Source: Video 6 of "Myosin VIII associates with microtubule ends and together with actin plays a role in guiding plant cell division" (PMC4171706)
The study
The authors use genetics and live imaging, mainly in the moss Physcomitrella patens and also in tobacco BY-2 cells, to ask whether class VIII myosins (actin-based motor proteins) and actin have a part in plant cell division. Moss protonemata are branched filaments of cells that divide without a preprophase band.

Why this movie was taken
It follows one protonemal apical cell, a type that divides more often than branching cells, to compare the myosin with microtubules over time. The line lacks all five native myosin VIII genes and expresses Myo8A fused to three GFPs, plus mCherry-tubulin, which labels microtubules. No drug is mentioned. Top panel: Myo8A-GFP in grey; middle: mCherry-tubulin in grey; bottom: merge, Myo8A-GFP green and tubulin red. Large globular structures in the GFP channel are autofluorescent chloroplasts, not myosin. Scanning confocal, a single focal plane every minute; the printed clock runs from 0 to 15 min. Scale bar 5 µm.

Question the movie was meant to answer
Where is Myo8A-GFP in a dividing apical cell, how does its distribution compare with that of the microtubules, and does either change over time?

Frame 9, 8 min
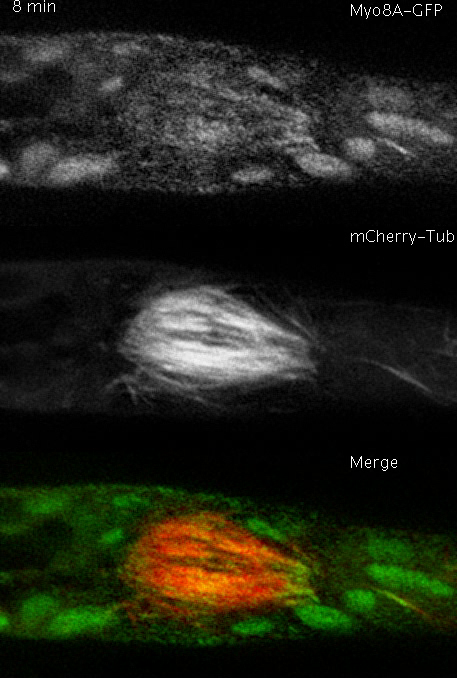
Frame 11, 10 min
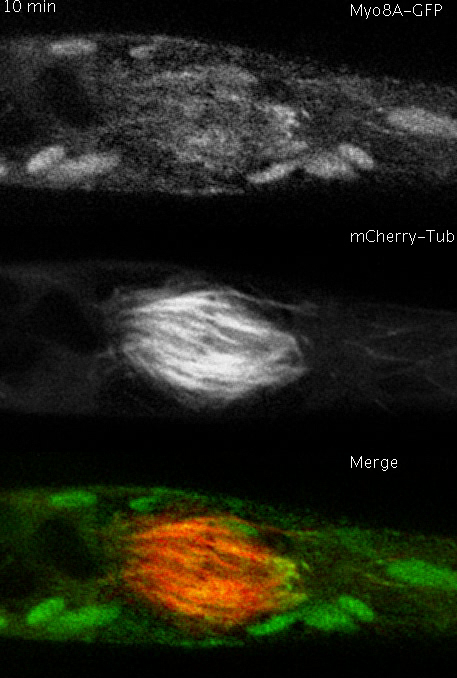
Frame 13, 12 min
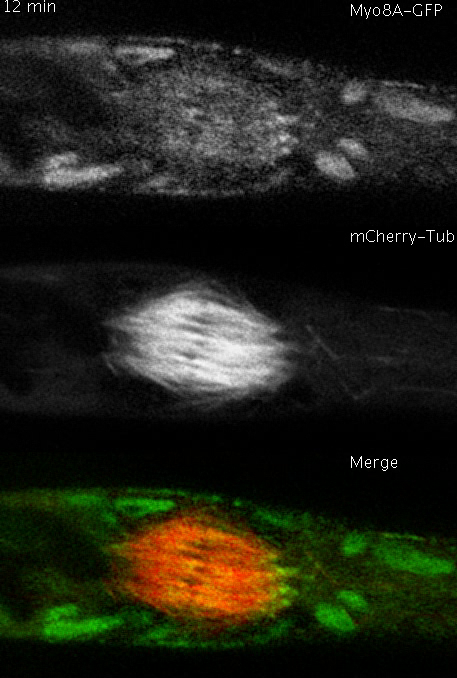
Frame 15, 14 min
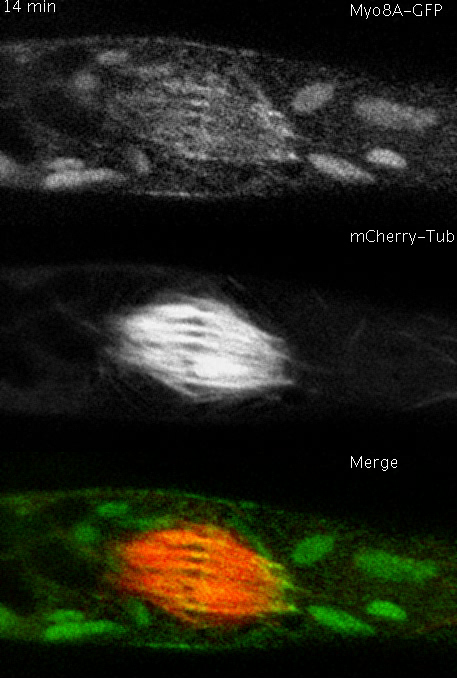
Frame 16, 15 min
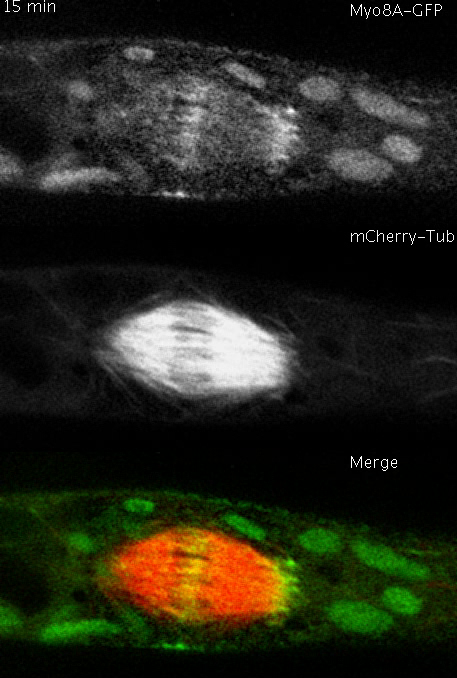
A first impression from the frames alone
Myo8A caps one spindle pole only, on the tip side. Seen: Myo8A gathers at tipward bundle ends from about 7-8 min and is still there at 15 min, while the basal pole shows only haze. Dimmer cap tubulin than mid-spindle argues against bleed-through. Known: moss protonemal cells are polarised and their spindles lack centrosomes. Inference: the two poles may differ in composition (minus-end factors, actin, ER or vesicles), so the spindle would carry tip-base polarity before cytokinesis. The notes describe the cap, but its one-sidedness is unexplained.

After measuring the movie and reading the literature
Myosin caps one spindle pole in some cells
In two of five filmed moss cells a motor protein gathers steadily at one end of the division spindle rather than both, but the link to the growing tip rests on a single cell and a branching cell with a known tip did not show it.

The claim that Myo8A marks the tip-side pole as a rule is not established. It needs many cells with a visible tip, both poles in depth and a minus-end marker, which these movies lack. The one cell with an obvious tip, the branching cell of Video 3, has no tipward excess (base/tip mean 1.28, with the neck ring confounding the base). What stands is narrower: in 2 of 4 apical cells one spindle end steadily carries more Myo8A.

In movie 6 a comb of bright bundle ends appears at the right pole from about 8 min, absent at 6 min, and grows until 15 min. Matched for tubulin, GFP there is about twice that of the left end (mean 1.96, nine of nine frames), and the excess survives subtraction of local cytoplasm. It is not bleed-through, because tubulin is brightest in mid-spindle where GFP is lower. The basal end was less sharp in four of nine frames, so focus may help early on, but the ratio is 2.0-2.4 where sharpness is equal.

Video 7, a z-projection, repeats the inequality (ten of ten frames, mean 1.55), but its tip is not in view. The other two apical cells do not repeat it. The latrunculin cell has equal ends (0.95). The control in Video 8 reverses from 2.05 to 0.40, with plastids nearby and no tubulin to match. Equal ends under latrunculin could hint at actin dependence, but one unpaired cell cannot show it.

Cause is untested. In both capped cells that side had more microtubules earlier, in line with the apical prophase bias in a review and the TPX2 apical cap. That, with cell taper, makes right the likely tip in movie 6. Yet the cap grows after tubulin evens out, outside tubulin reverses in Video 7, and the latrunculin cell's early convergence leaves no cap. Brighter tipward cytoplasm may contribute in movie 6.

The paper says the protein is at the poles "to some extent", displays the cap in Fig 5B without comment, and draws both poles occupied. Figures 2, 3, 5, 6, 8, 10 and two figure supplements were viewed, and both supplementary files read or searched; none measures the poles. No openly licensed paper found reports the inequality. The observation is confirmed in this cell; the polarity reading is a lead, to be tested by scoring caps blind against the tip in many cells.

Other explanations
1. Cell-to-cell variation with no rule about the tip. For: 2 of 4 apical cells only, a reversing control, a branch cell without a tipward excess; tip known in none of the other apical cells. About 45%, as likely as any single rule.
2. Focal plane or tilt. For: movie 6 is one plane, basal end less sharp in 4 of 9 frames. Against: ratio stays 2.0-2.4 when sharpness is equal; Video 7 is a z-projection. About 10% as main cause.
3. More Myo8A-rich cytoplasm on the tip side. For: brighter tipward cytoplasm in movie 6, and GFP outside Video 7's capped end is higher in frames 2-4 (69/49, 59/46, 53/46); apical puncta in Fig 2A. Against: excess survives subtraction; in Video 7 cytoplasm is not higher on that side in frames 5-10. About 15% as main cause, a likely contributor.
4. Plastid autofluorescence. For: plastids abut the tip pole, and confound Video 8. Against: comb shape that follows bundle ends. About 5%.
5. Bleed-through: under 2%.
6. Actin-dependent cap. For: equal ends in the LatB cell. Against: one unpaired cell, plastids at both ends, and the paper finds spindle localisation apparently actin-independent. Open; ER or vesicles untested.

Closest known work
Nearest opened: PMC4171706 (source, passages and figures): same protein at spindle poles, poles treated as equivalent, though Fig 5B displays the cap.
PMC9072379 (opened, passages): TPX2-1, -2 and -4 on an apical microtubule cap at the nucleus before envelope breakdown in caulonemal apical cells; TPX2-1 then at "spindle poles". Same apical bias, but prophase and another protein. Actin at basal versus apical poles did not differ, in gametophore initials.
PMC5371999 (opened, passages): review; moss prophase microtubules more abundant on the apical side, dependent on gamma-tubulin, not augmin.
Left as new: a steady inequality of Myo8A between the two ends of the formed spindle, in 2 of 4 apical cells, not remarked in these passages.
Not opened: PMC8750215, PMC8298521 (abstracts or openings only).

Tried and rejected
Rejected as main causes: bleed-through, defocus, plastids in movie 6. Microtubules outside the pole as carrier: filament index near equal in frames 8-10 (3.84/3.72, 2.67/2.79, 2.76/2.59) and tipward-biased in 13-14 (3.49/2.12, 2.89/1.71); not decisive. My first reading that Video 8 ends were unusable was replaced by a check: LatB ratios 0.73-1.06 over 9 frames; control 2.05 falling to 0.40, no tubulin channel there, so distance from the midzone was used (the same measure gives 1.50-1.80 in Video 7). Video 3: base/tip 0.86-1.56 over 9 frames, base end overlaps the neck puncta. One script failed on an edge case and was redone.

